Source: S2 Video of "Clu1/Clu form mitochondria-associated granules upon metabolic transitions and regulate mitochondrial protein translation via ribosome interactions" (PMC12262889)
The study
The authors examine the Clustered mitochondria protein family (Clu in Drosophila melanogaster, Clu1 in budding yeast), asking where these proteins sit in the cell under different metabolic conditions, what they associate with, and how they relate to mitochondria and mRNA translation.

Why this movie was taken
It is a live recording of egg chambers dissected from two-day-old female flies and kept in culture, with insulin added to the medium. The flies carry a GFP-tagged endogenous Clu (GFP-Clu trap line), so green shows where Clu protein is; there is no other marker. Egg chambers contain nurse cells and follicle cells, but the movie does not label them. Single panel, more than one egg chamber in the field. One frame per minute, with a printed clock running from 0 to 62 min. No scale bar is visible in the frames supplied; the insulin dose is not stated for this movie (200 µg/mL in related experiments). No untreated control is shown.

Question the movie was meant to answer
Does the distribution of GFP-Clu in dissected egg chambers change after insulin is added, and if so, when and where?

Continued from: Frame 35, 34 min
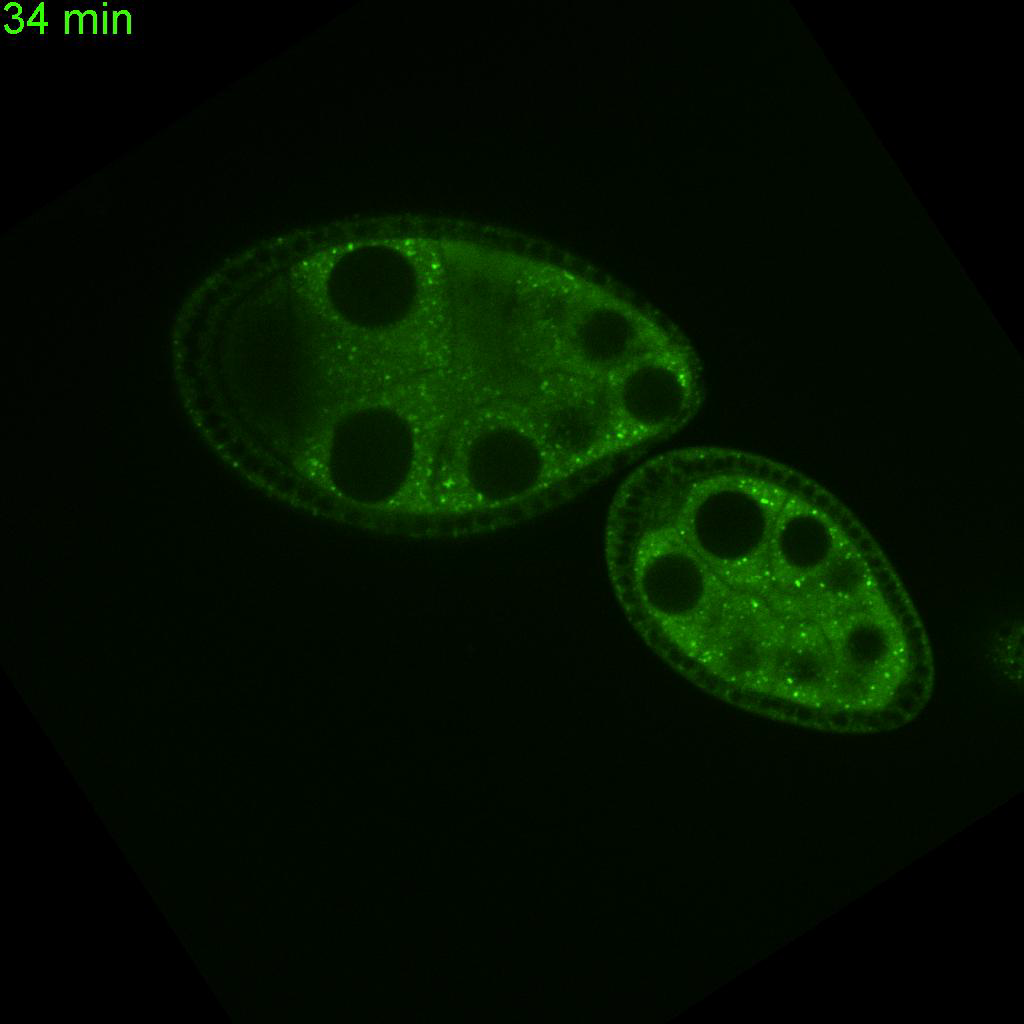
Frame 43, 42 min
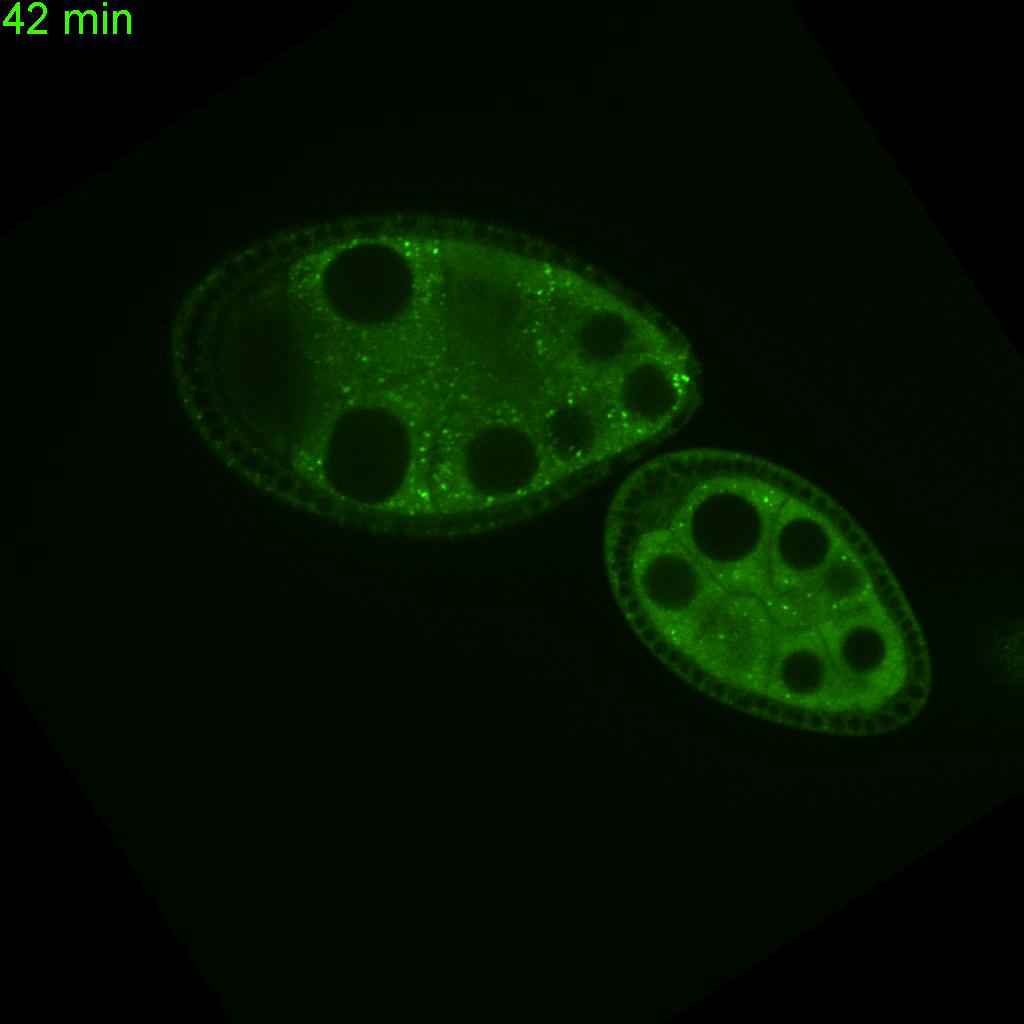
The two germlines now diverge: nurse cells of the larger chamber keep their Clu particles, while those of the younger chamber are losing theirs. In the younger chamber the decline that began at about 30 min continues steadily, with the anterior nurse cells leading. By 42 min a smooth GFP-Clu haze fills most of the cytoplasm, with only scattered points left near the centre and around the posterior nuclei. In the larger chamber, particles stand out more sharply at the anterior tip and around several nuclei.

The younger cells are probably dissolving particles back into the soluble pool: their haze brightens by a few percent over these minutes while the total signal in the cytoplasm holds steady. Bleaching or protein loss would do neither, and bleaching alone would not spare the neighbouring chamber. Signalling may have adapted or culture stress set in. However, the younger chamber's optical section shifts over the same minutes, bringing new nuclei and borders into view, so particles may partly lie out of plane.

The follicle cells seem to follow their own chamber. Points in the larger chamber's posterior epithelium are as bright as at any time so far, whereas those around the younger chamber begin to fade.

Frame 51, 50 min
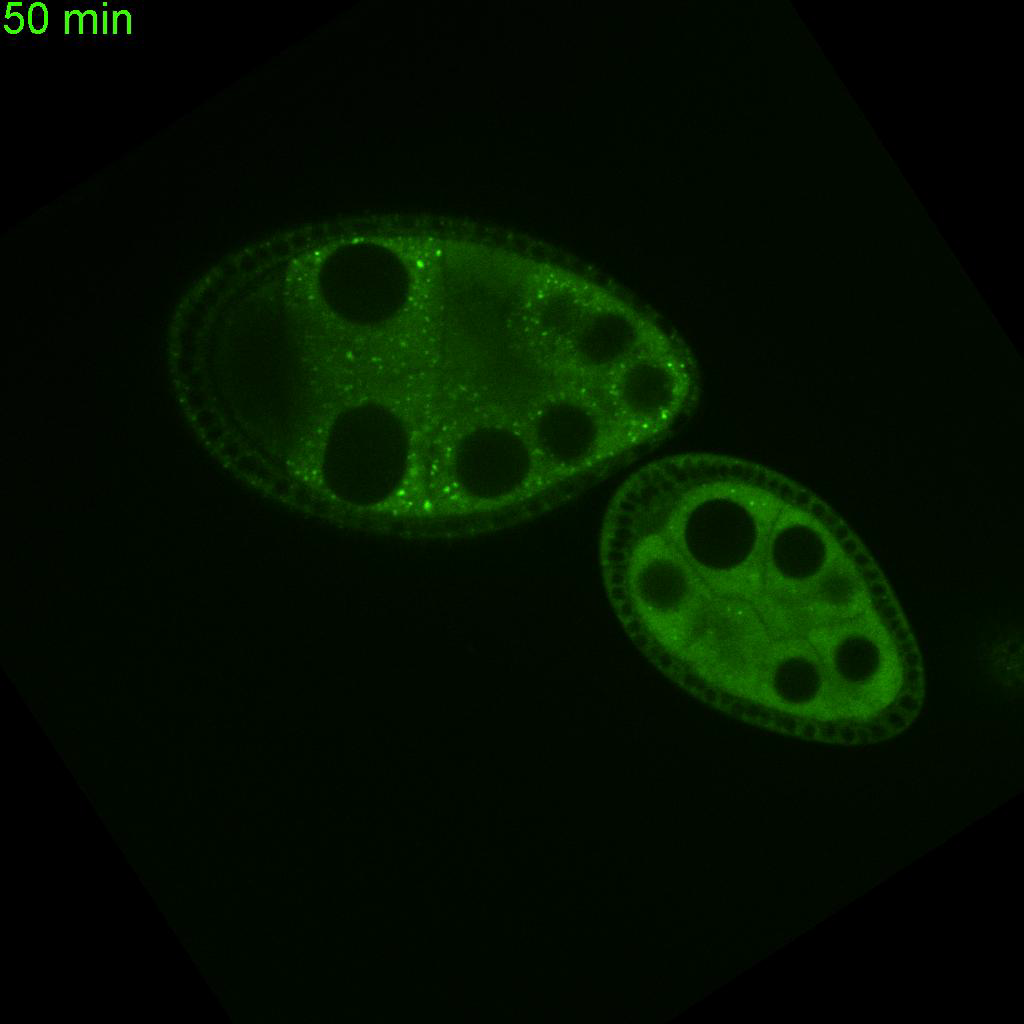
The younger chamber's nurse cells are returning Clu to its dispersed state, while the larger chamber's germline keeps its particles and lets some grow. In the younger chamber, the points still scattered near the centre and around the nuclei at 42 to 45 min become steadily fewer, and by 50 min almost none stand out from a smooth GFP-Clu haze. Largely the same nuclei and borders stay in view throughout, so the focal shift I allowed for at 42 min cannot easily explain the loss. The haze stays bright, which argues for dissolution into the soluble pool rather than wholesale Clu degradation.

Assembly therefore looks reversible even though insulin was presumably still present. In other work stress disperses these particles, so the younger cells may be running short of oxygen or nutrients, or their insulin signalling may have adapted; nothing here reports either. The larger chamber's posterior nurse cells instead coarsen theirs: at about 46 to 50 min several large, bright bodies lie on either side of the border between two big nuclei, where many smaller points had been. Fusion or growth of large particles at the expense of small ones could produce them. The contrast may reflect a stage difference, though one chamber of each cannot establish that.

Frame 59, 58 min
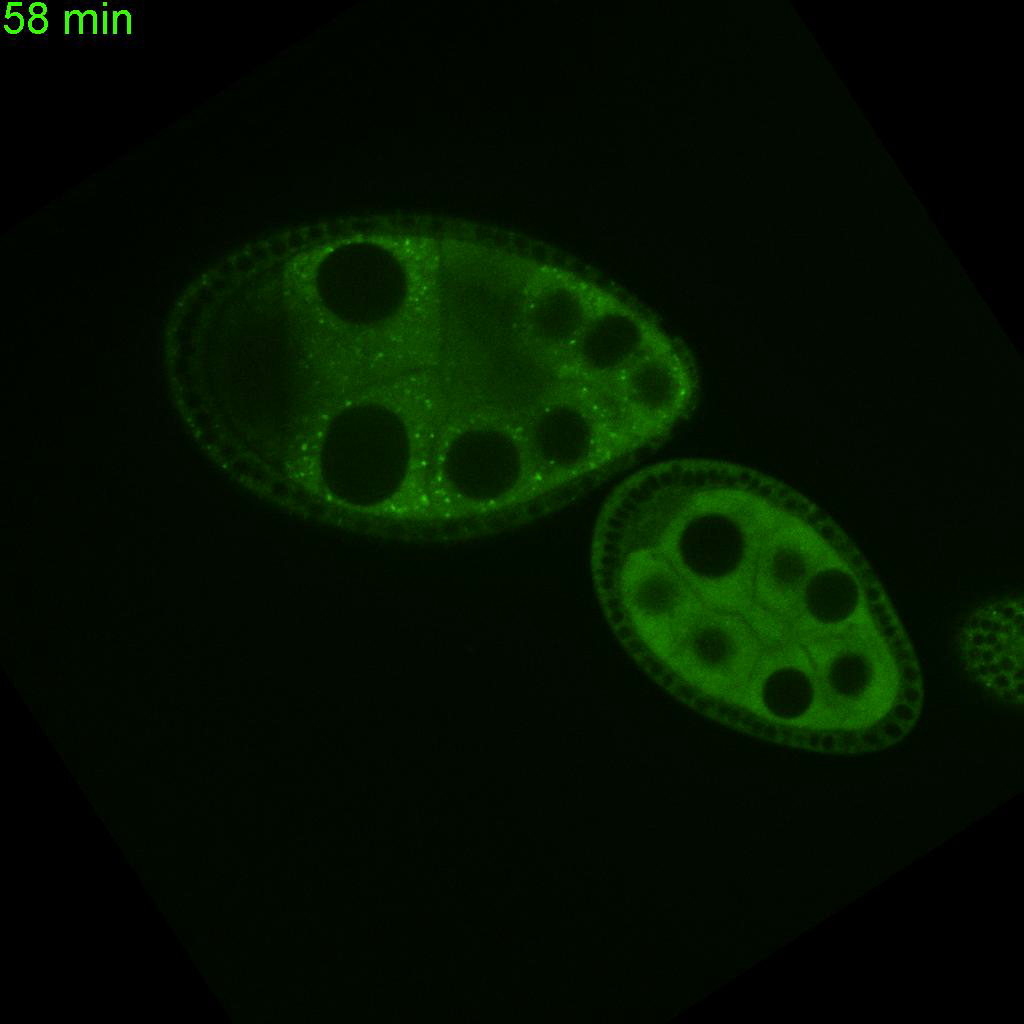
The younger chamber's nurse cells have completed the return to dispersed Clu, and the larger chamber is starting to follow. In the younger cyst the last scattered points fade by about 53 to 54 min. The optical section then jumps between 55 and 57 min, bringing different nuclei into view, yet GFP-Clu is just as smooth in this new plane. That is good evidence that particles have dissolved through much of the cyst rather than drifted out of focus. The points in its follicle cells have faded as well.

In the larger chamber, particles persist around the posterior nuclei and at the anterior tip, but by 58 min they look dimmer and fewer, especially in the cytoplasm between the two big posterior nuclei. The fine particles had already dropped by about a tenth between 50 and 54 min, before the jump. The sharper fall across the jump may be partly focal. If the decline is real, the two chambers may differ in timing rather than in kind, as adapting insulin signalling or accumulating culture stress would predict.

The same jump brings a third chamber back into the section at its surface. Its follicle cells carry Clu around dark nuclei with some bright points, as they did when it grazed the plane earlier, but its germline remains unseen.

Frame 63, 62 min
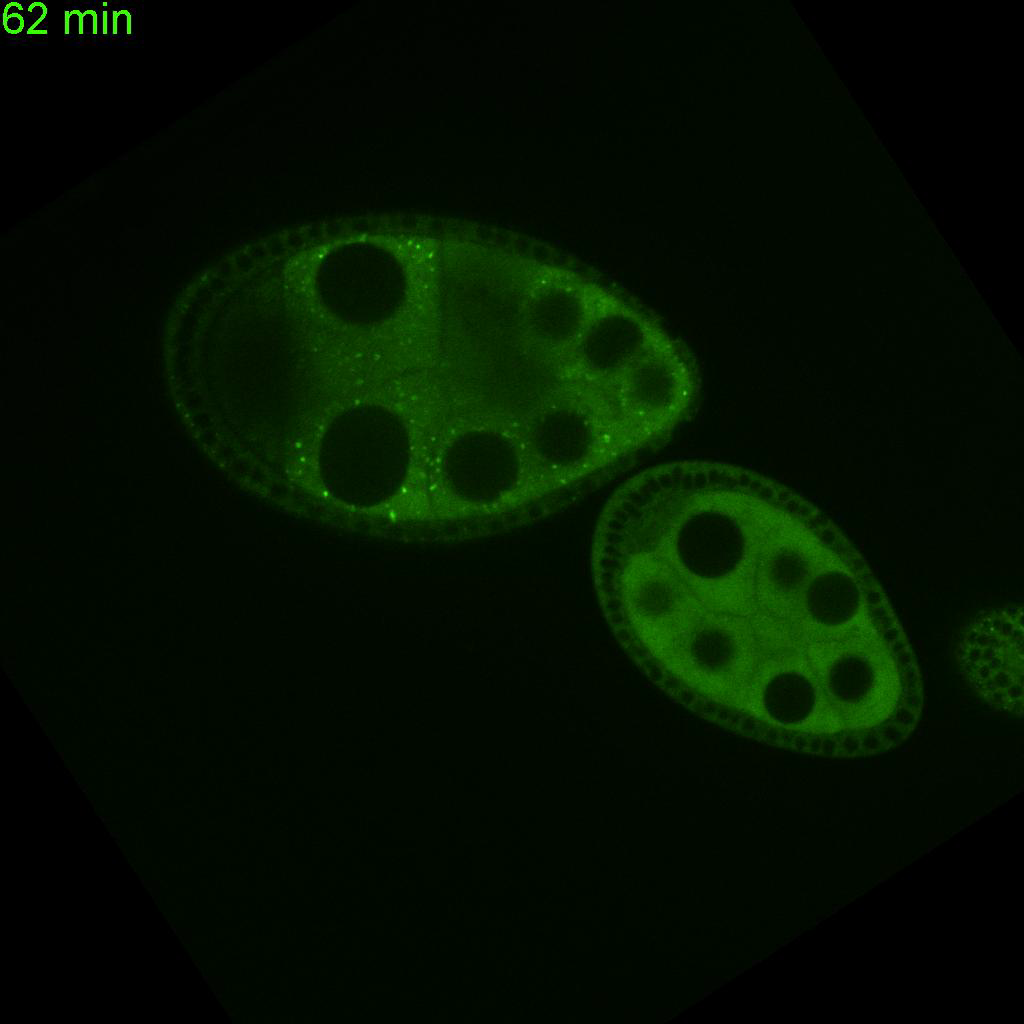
The larger chamber's nurse cells are now losing Clu particles too, though more slowly and less completely than the younger cyst. Between 58 and 62 min the fine points thin out around both big posterior nuclei and at the anterior tip, leaving smoother GFP-Clu haze and a minority of bright particles. The same nuclei stay in view at almost the same size, so the focal jump I allowed for at 58 min explains little of this further loss. Small particles are probably dissolving first, although some could be merging into the bright survivors.

The younger cyst stays fully dispersed, so its return to the soluble state is stable over this interval. Both germlines therefore assembled Clu after a delay and then began reversing it on different schedules. Fading insulin signalling or growing culture stress could explain the reversal, but without an untreated control this movie cannot separate them, or prove that insulin caused the assembly.

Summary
Nurse cells supply the oocyte with RNA, protein and organelles, and in other work their Clu forms mitochondria-associated particles when flies are well fed. Here GFP-Clu starts as an even haze in the nurse-cell cytoplasm and stays so through 10 min. Faint points gather first in the posterior follicle cells, from about 8 to 10 min. Nurse-cell particles appear in the larger chamber at about 12 to 13 min and in the younger one at about 15 to 17 min, then fill much of both germlines by 26 min. They probably assemble from existing Clu, since the surrounding haze dims slightly in both chambers. Much Clu remains diffuse throughout.

Assembly then reverses. The younger chamber peaks at about 28 min, thins out from about 30 min, anterior end first, and is smooth by 53 to 54 min. Its haze brightens again as particles vanish, which favours dissolution over degradation or bleaching. The larger chamber holds its particles and coarsens some into large bodies by 46 to 50 min, then declines, with fewer, often bright ones at 62 min. The oocyte never shows clear particles. Follicle-cell points strengthen into the 30s and then fade, earlier around the younger chamber. Fading insulin signalling or culture stress could explain the reversal.

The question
Yes, GFP-Clu distribution changes, but the movie answers only partly. It shows when and where: nurse cells go from diffuse Clu (0 and 9 min) to particles (from about 12 to 13 min, strong at 26 min), followed by complete loss in the younger chamber and partial loss in the larger one (42 and 62 min). Follicle cells show a weaker change of the same kind. Particles gather in many cells of both chambers, so focal drift alone cannot explain them.

The movie does not prove that insulin is the cause. It has no untreated chamber, no clear pre-insulin baseline and no readout of insulin signalling. Other work makes insulin likely: it restores particles within 15 min in follicles from starved flies, whereas insulin-free medium dissolves existing particles within 30 min (PMC12136168). Two fully viewed chambers in single optical sections also cannot establish typical timing.

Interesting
1. The chambers lose particles on different schedules in the same medium. Stage, oxygen supply or damage could set how long particles last; I am confident of the difference, not its cause. Imaging many staged chambers in 3D, with fresh insulin added late and an Akt-activity reporter, would test this.

2. In the larger chamber, one mid-chamber nurse cell looks smooth from about 18 min to the end beside a particle-rich neighbour, with a sharp border between them. Nurse cells may regulate Clu individually despite sharing cytoplasm through ring canals. My confidence is low, because the haze in this cell dims by about a third between 10 and 62 min while its neighbour's holds, as if an out-of-focus nucleus were approaching the plane. Z-stacks with membrane and mitochondrial markers would help.

3. Follicle cells may respond before the germline: points rise in the posterior epithelium by 8 to 10 min, and a third chamber grazing the section shows them by 9 min. I am moderately sure, since faint points are easier to see in these dim cells and a surface view gives a similar texture. Imaging the epithelium face-on, before and after insulin or vehicle, would test whether direct exposure to the medium sets the order.

